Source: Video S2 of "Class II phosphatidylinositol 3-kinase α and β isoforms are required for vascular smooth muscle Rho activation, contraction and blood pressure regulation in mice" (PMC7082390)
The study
The authors use knockout mice and siRNA-treated cultured cells to test what two class II PI3-kinases, PI3K-C2α and PI3K-C2β, do in vascular smooth muscle.

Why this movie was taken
It is one of a set of four comparing siRNA treatments (control, C2α, C2β, both). Here, cultured human aortic smooth muscle cells (HASM) were transfected with siRNA against PI3K-C2α alone. The treatment is known from the file order and caption; it is not printed in the frames. Cells are loaded with the calcium indicator Fluo-8 (shown in grey; brighter when intracellular free calcium rises), which also shows cell outlines, so the area each cell covers can be followed. Single panel, confocal, 37 °C. The calcium ionophore ionomycin (0.3 µM) is added at 1 min. One frame about every 10 s; the printed clock (h:min:s) runs from about 2 s to 11 min 13 s. No scale bar is visible.

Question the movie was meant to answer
In cells treated with PI3K-C2α siRNA, what happens, if anything, to Fluo-8 brightness and to cell shape and area after ionomycin, and when?

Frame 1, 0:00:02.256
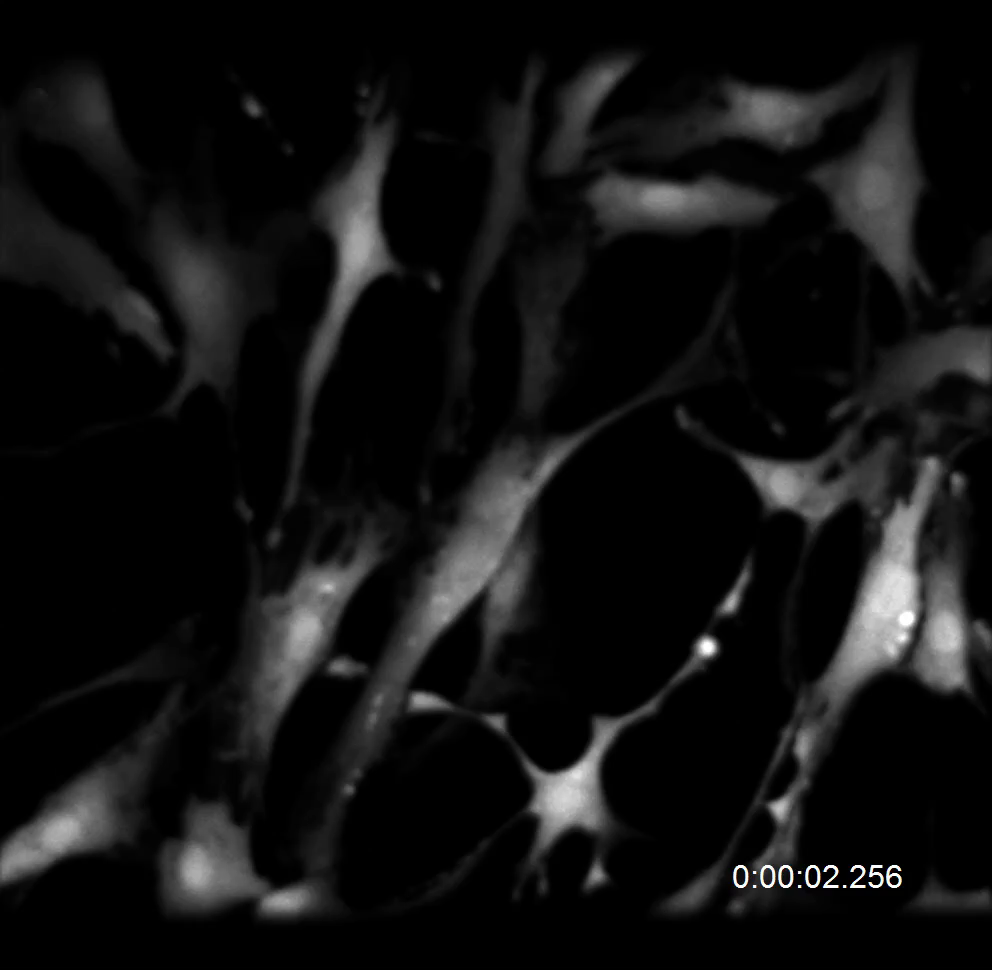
These human aortic smooth muscle cells contract when free calcium rises: calcium-calmodulin activates myosin light chain kinase, phosphorylated myosin pulls on actin, and the force reaches the dish through adhesions. Myosin phosphatase opposes this, and Rho-Rho kinase signalling restrains the phosphatase, so the same calcium can yield more or less force. Earlier work in vascular smooth muscle placed PI3K-C2α upstream of calcium-dependent Rho activation. Ionomycin carries calcium across membranes without needing receptors or channels, so the experiment separates two questions: does calcium still rise after PI3K-C2α siRNA, and do the cells still shorten in response? Knockdown itself cannot be judged from the image.

The cells are at baseline, about a minute before ionomycin. They are spread and anchored, some as long spindles, others as stellate bodies with thin processes reaching their neighbours. The smoothly concave edges between attachment points, clearest in the small stellate cell in the close-up, suggest resting tension held by adhesions. Fluo-8 is moderate in most cell bodies, often strongest over the probable nucleus. Because it is a single-wavelength dye, differences between cells may reflect loading or thickness as much as calcium, so each cell must serve as its own reference. The few intense round spots are probably blebs or compartmentalised dye.

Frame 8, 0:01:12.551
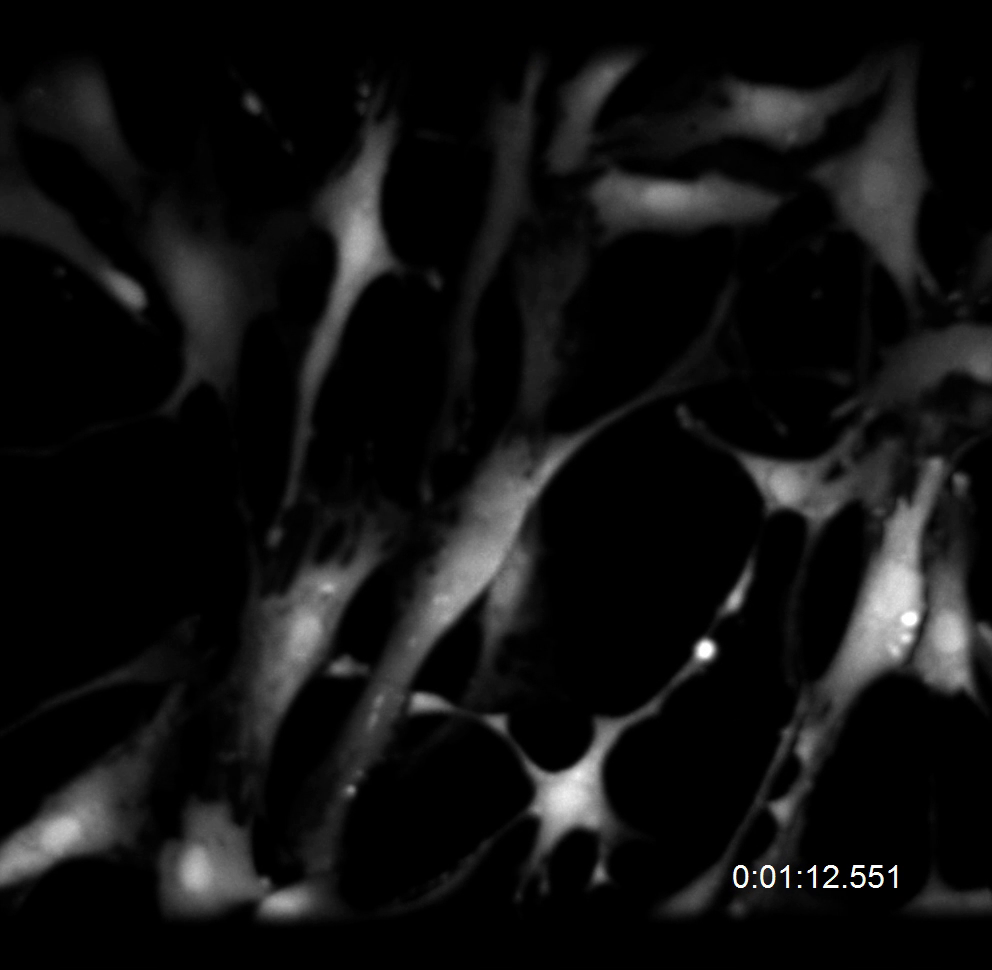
Free calcium is just starting to rise, and unevenly: ionomycin is marked at about 0:52, and 20 s later Fluo-8 is about 10-20% above its pre-addition level in the central spindle, the stellate cell and the lower-left cells. Several cells toward the top and the curved cell at the right edge have not yet changed. Before the addition every cell was dimming slightly, so an upturn in some cells at once is unlikely to be baseline flicker, although a small focus shift on addition could contribute. The ionophore must mix through the medium and enter membranes before influx outpaces the pumps, which could explain the slow, staggered start. Nearly all cells keep their outlines and attachments, so no general contraction has started.

One cell, at the upper left edge, did lose area, but before ionomycin. Its broad tail drew back toward the body and its lower margin withdrew, mostly by 0:42, leaving faint specks that may be retraction remnants. Probably weakened adhesions gave way under resting actomyosin tension. The brighter, blunt tip more likely reflects gathered, thicker cytoplasm than a calcium rise, though a local one cannot be excluded. This shortening should not be counted as an ionomycin response.

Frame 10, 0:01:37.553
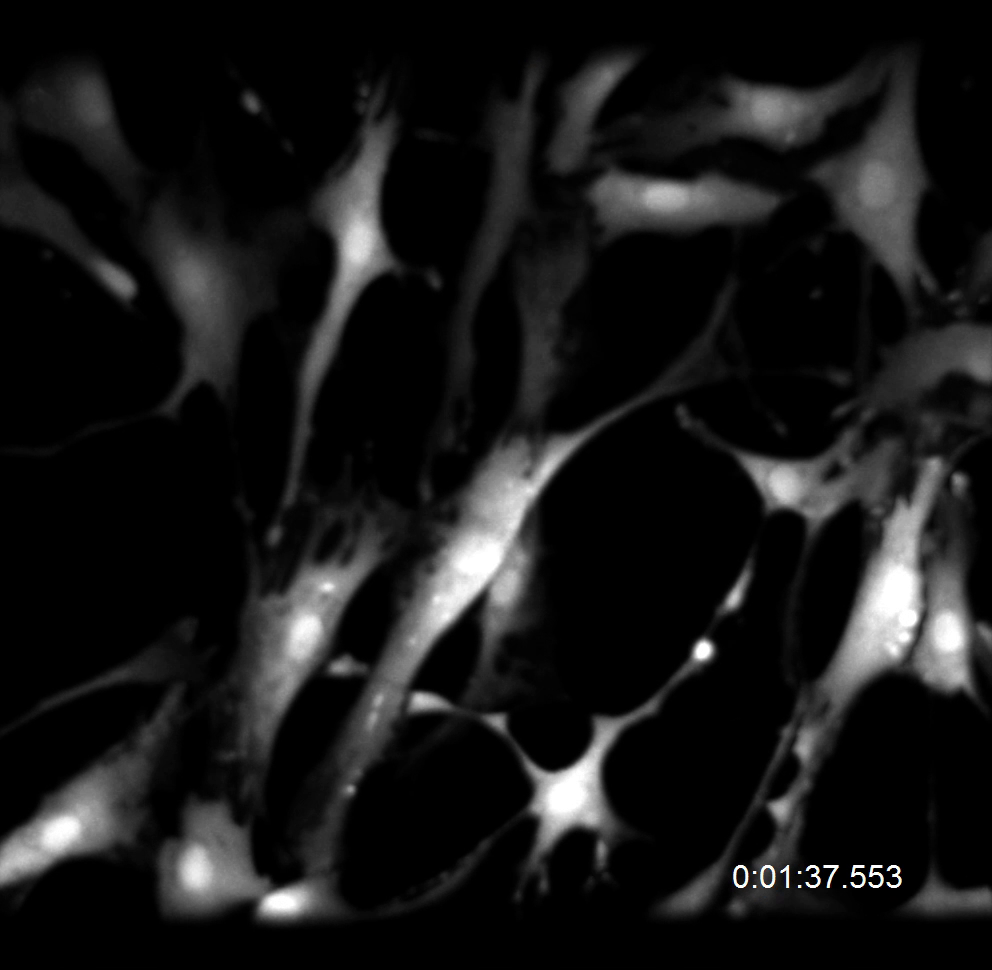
Free calcium is now rising across nearly the whole culture, about 45 s after ionomycin was marked, so the PI3K-C2α siRNA-treated cells do mount a calcium response. Averaged over the field, Fluo-8 is about 20% above its pre-addition level by 1:22 and about 45% above by 1:37, consistent with ionophore influx, and probably store release, outpacing the calcium pumps. Relative to each cell's own baseline, the central spindle gains most, about 70-90%; most others gain about 30-50%, including dim cells toward the upper left, and the curved cell at the right edge only about 15%. Both the size and the start time differ between cells, which argues against a simple illumination change. The stellate cell and the right-hand spindle are saturating, so their true gain is hidden.

The probable nuclei stand out most; the central spindle's was barely distinguishable before. Calcium can enter through nuclear pores, but dye behaviour and nuclear thickness may exaggerate the difference.

Main bodies and long attachments hold their outlines, so calcium has risen before any general shortening. One small attachment does give way: the foot of a short process of the stellate cell comes loose and its contents draw up toward the body, probably as an adhesion yields. The upper-left tail draws back slightly further, continuing its pre-ionomycin retraction.

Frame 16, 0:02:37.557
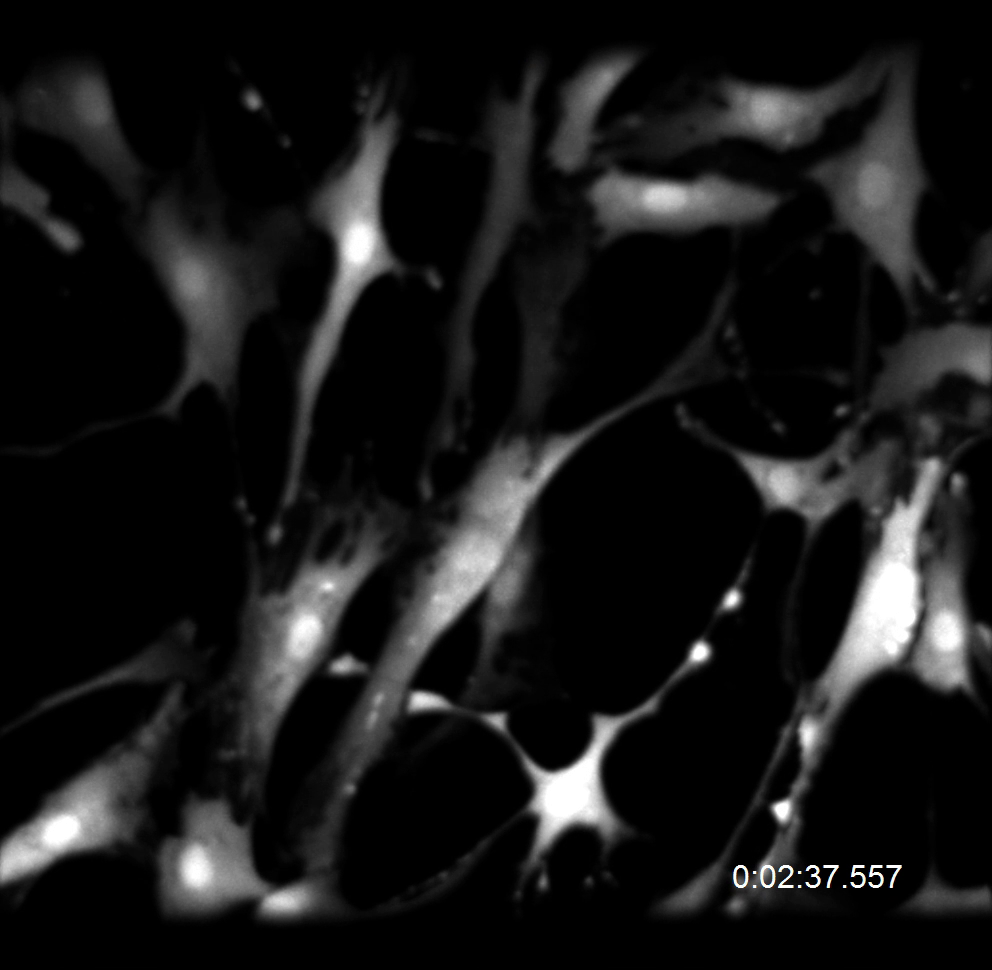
The cells' calcium responses now diverge, while most still do not contract, about 1 min 45 s after ionomycin was marked. The stellate cell and the large spindle near the right edge stay high or brighten further, whereas the central spindle fades steadily and its nuclear region loses contrast; the flat dim cell just above it is already back to its starting level. Calcium pumps probably regain ground in these cells, though dye loss is possible; simple bleaching or dimmer illumination should not spare their neighbours.

Thin processes change before cell bodies do. The stellate cell's loosened short process is drawn in by about 1:57, leaving two specks where its foot had been. On the strand beyond this cell, an elongated swelling condenses by about 2:07 into a second compact bead, and swellings on the lower-right process become brighter and more compact. High calcium can destabilise microtubules, so membrane and cortical tension may be gathering cytoplasm into beads. Their brightness partly reflects thickness.

The tip of the upper-left cell withdraws faster after about 2:07. Ionomycin may be adding to its earlier retraction, but most main bodies keep their area and attachments despite the calcium rise. This is no sign of impaired contraction yet: in the companion control siRNA movie, cells have also lost almost no area by this time.

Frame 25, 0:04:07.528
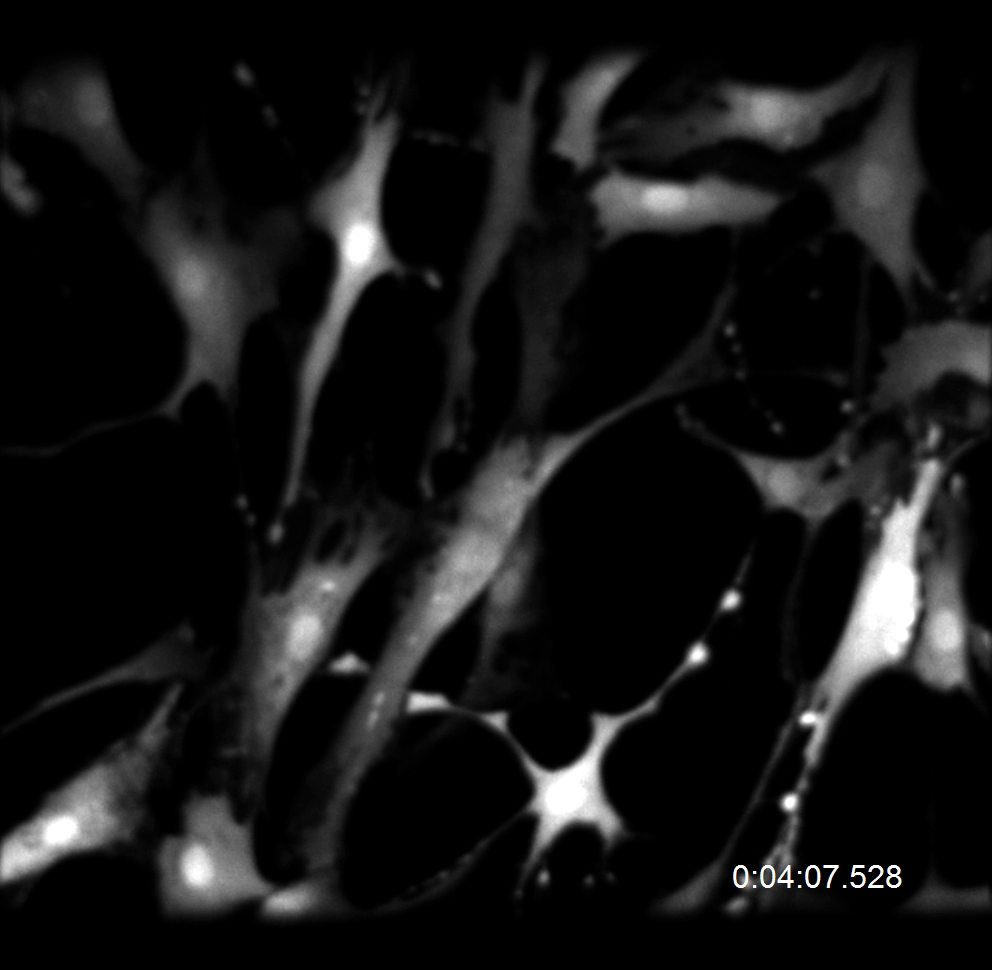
Sustained calcium has still not produced a general contraction about 3 min 15 s after ionomycin was marked, but it is too early to call this abnormal. The large right-hand spindle and the stellate cell remain very bright, yet their bodies and main attachments barely move, and only about 1-3% of the starting cell territory has been vacated, mostly by the upper-left cell. In the companion control siRNA movie the figure at this time is similar, about 3-4%, so shortening in this preparation normally lags calcium by minutes. Slow build-up of force against adhesions therefore remains a sufficient explanation here.

Other cells dim, including the lower-left-central cell over its probable nucleus and the small cell beside the right-hand spindle, suggesting partial calcium recovery, though dye loss may contribute.

Remodelling continues mostly in thin processes. Along the lower-right process, the lower bead rounds up and shifts toward the cell body, while the upper swelling condenses mainly after 3:27; cortical or membrane tension is probably gathering cytoplasm. The upper-left cell is the exception: its tail has nearly withdrawn to a small remnant at the field edge, extending the retraction that began before ionomycin.

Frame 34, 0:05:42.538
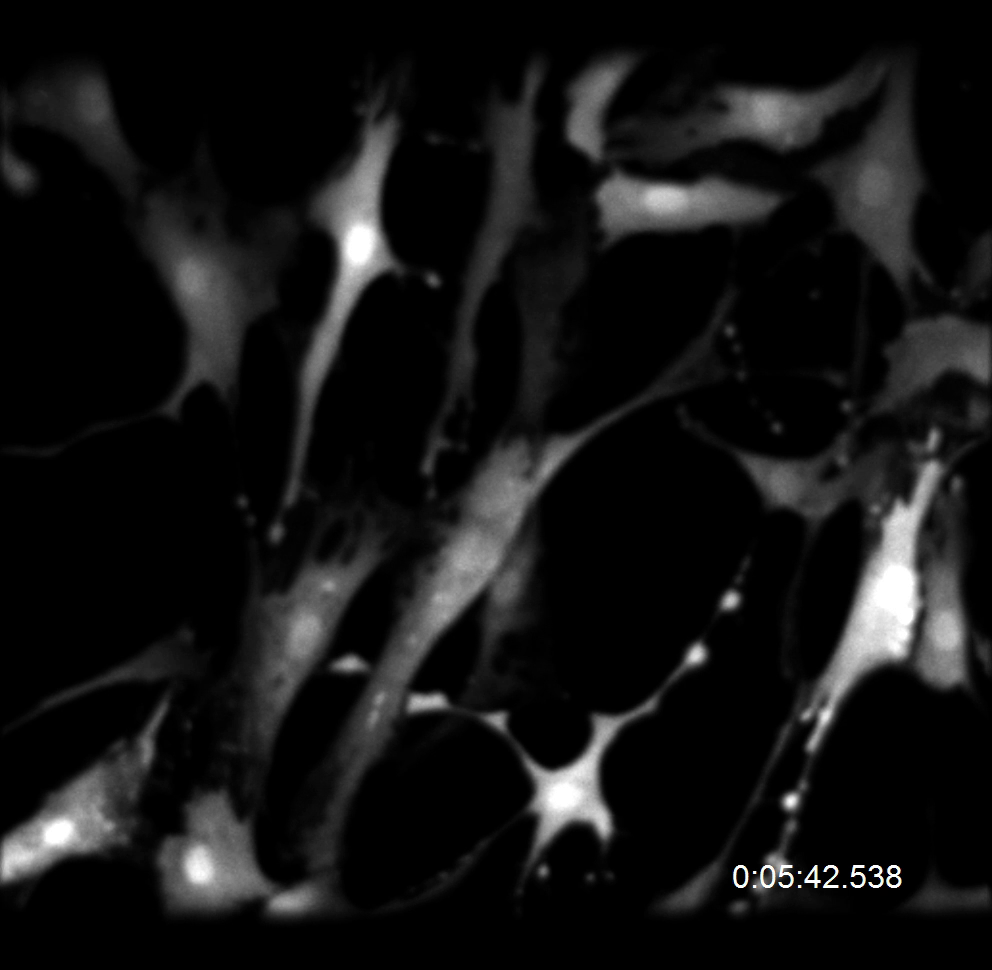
Most cells still hold their area about 4 min 50 s after ionomycin was marked, while Fluo-8 begins to ease in several strong responders. It falls by about 13% in the stellate cell since 4:07 and by about 10% in the unsaturated parts of the right-hand spindle, leaving both about 30-40% above their pre-addition level; the upper spindle does not fall at all. The right-hand spindle was already dimming at least this fast before ionomycin, so bleaching or dye loss could account for its change, and calcium recovery is only likely in part.

A difference from control cells is starting to appear: about 2-4% of the starting territory is vacated here, against about 6-9% in the companion control siRNA movie. Weak coupling of calcium to force, or firmer adhesion in this field, would both fit.

Local retraction is spreading modestly. The lower-left cell draws in its upper margin, leaving a thinner tail and ragged edge, and the curved cell at the top pulls in and smooths its lower end. Adhesions are probably yielding selectively under tension. The upper-left remnant rounds up on a thin stalk.

The upper swelling beside the right-hand spindle's tail proves reversible: it shrinks and dims mainly between 4:07 and 4:52, perhaps draining into its process, whereas the lower bead persists.

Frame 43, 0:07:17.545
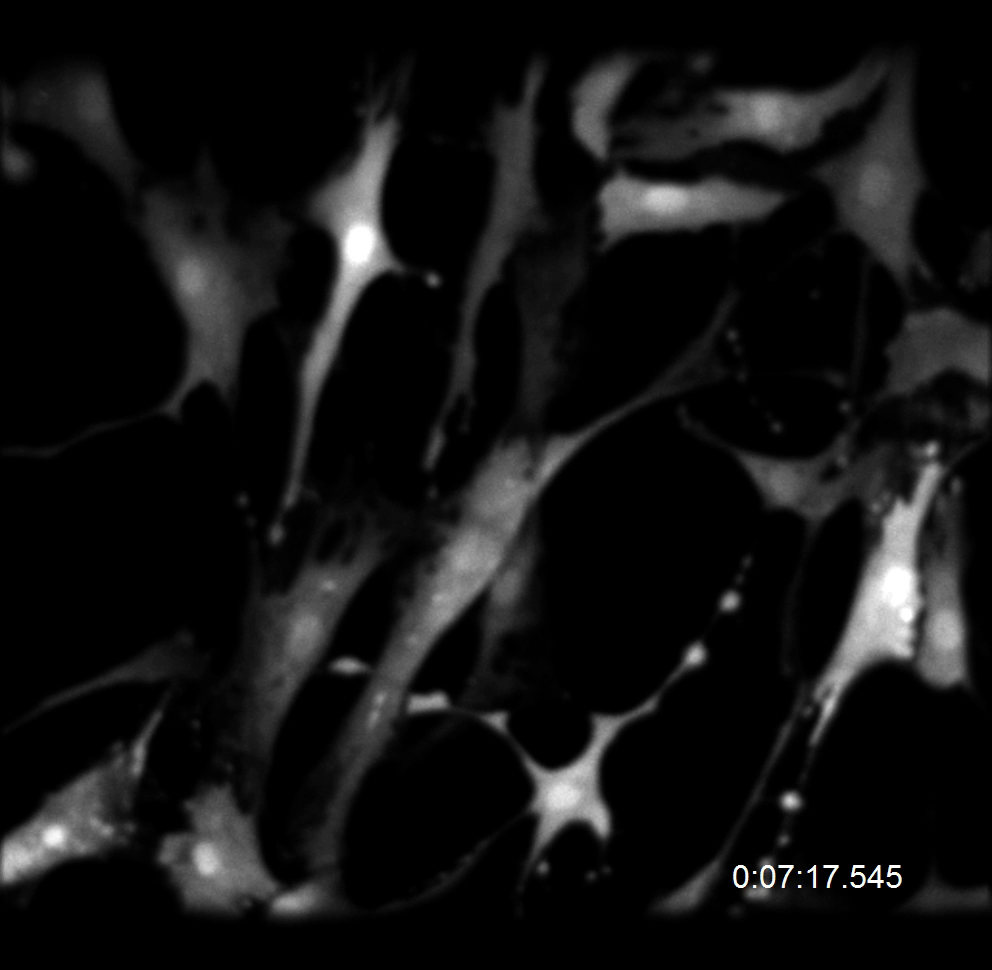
Most cells still hold their spread shape about 6 min 25 s after ionomycin was marked, and the contrast with control cells is now clear: about 3-5% of the starting territory is vacated here, against about 12-15% in the companion control siRNA movie. Weak calcium-to-force coupling would fit, but these are single fields of different cells.

Fluo-8 declines unevenly. The stellate and both lower-left cells lose about 15-20% since 5:42, ending near their pre-addition brightness, and the short lower-left cell's probable nucleus loses contrast; the right-hand spindle falls less and the upper spindle brightens slightly. Calcium may be recovering in the dimming cells, but dye loss or thinning cannot be separated from it.

Force is being resolved locally rather than as whole-cell shortening. The lower-left cell draws its upper margin in further, and its tail narrows into a beaded strand, probably as adhesions yield and cytoplasm gathers under cortical tension. The short cell beside it becomes more ragged without a clear loss of area. The right-hand spindle's tail thins as small swellings disappear, while the lower bead persists. Its scalloped flank could reflect small blebs, but the main body remains anchored.

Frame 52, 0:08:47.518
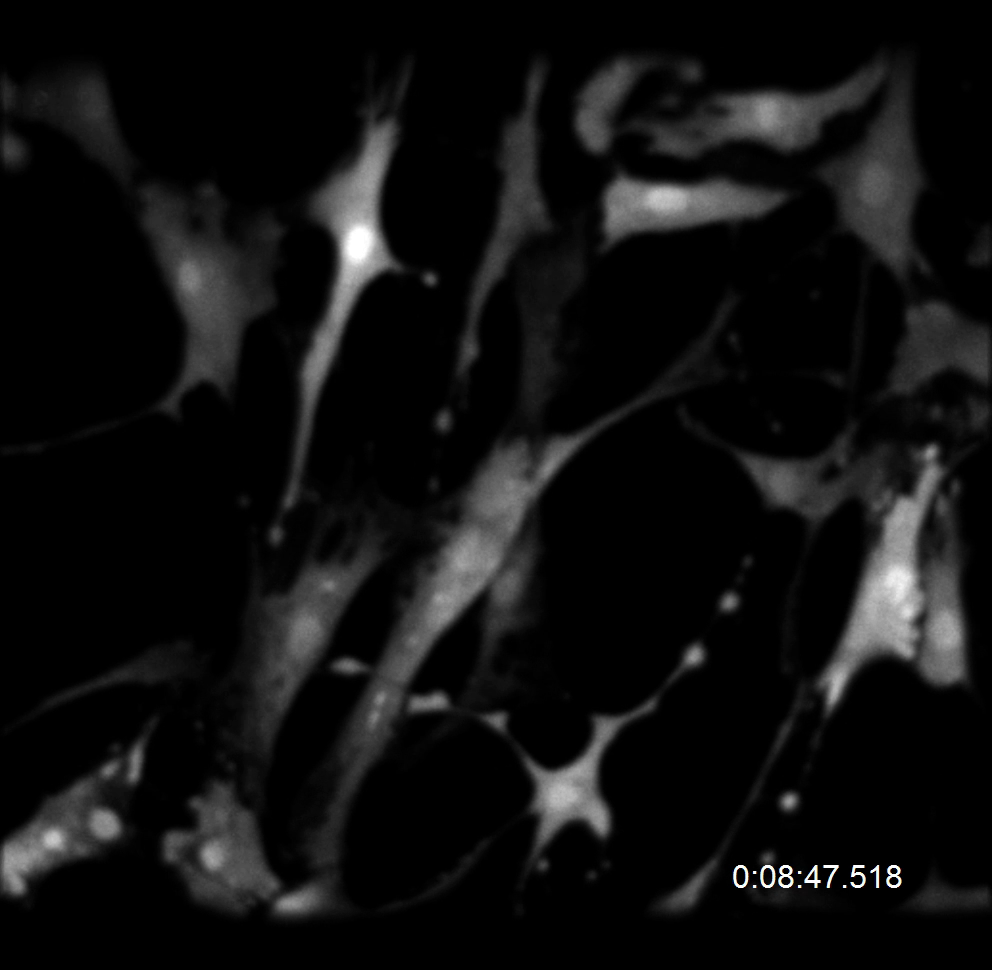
Force and membrane remodelling now affect more cell margins, about 7 min 55 s after ionomycin was marked, but there is still no general contraction: about 4-7% of the starting territory is vacated, against about 17-20% in the companion control siRNA movie. The cell beside the curved one at the top begins to draw in its thin sheet from about 8:07, opening a gap between them. The dim spindle beside the bright upper spindle withdraws its lower tail, whose swelling rounds into a bead and moves toward the body, probably after adhesions yielded. The right-hand spindle's tail also shortens to a blunter tip while its main body stays anchored and its Fluo-8 keeps falling, so this late retraction does not track a fresh calcium rise.

Fluo-8 has now dropped below its pre-addition level in the stellate and both lower-left cells. Calcium recovery alone should not carry it below that level, so dye loss or bleaching, and thinning where shape changes, probably contribute.

The lower-left cell forms a rounded swelling beside its probable nucleus, distinct by 8:17 and larger by 8:47, where only small spots lay before. A bleb is likely: membrane has probably separated from a weakened actin cortex, and cytoplasm has filled it. Its brightness partly reflects thickness. The short neighbour grows more lobed. Similar swellings form in the control siRNA movie, so prolonged ionophore exposure is a likelier cause than the knockdown. The stellate cell and most spindles keep their area.

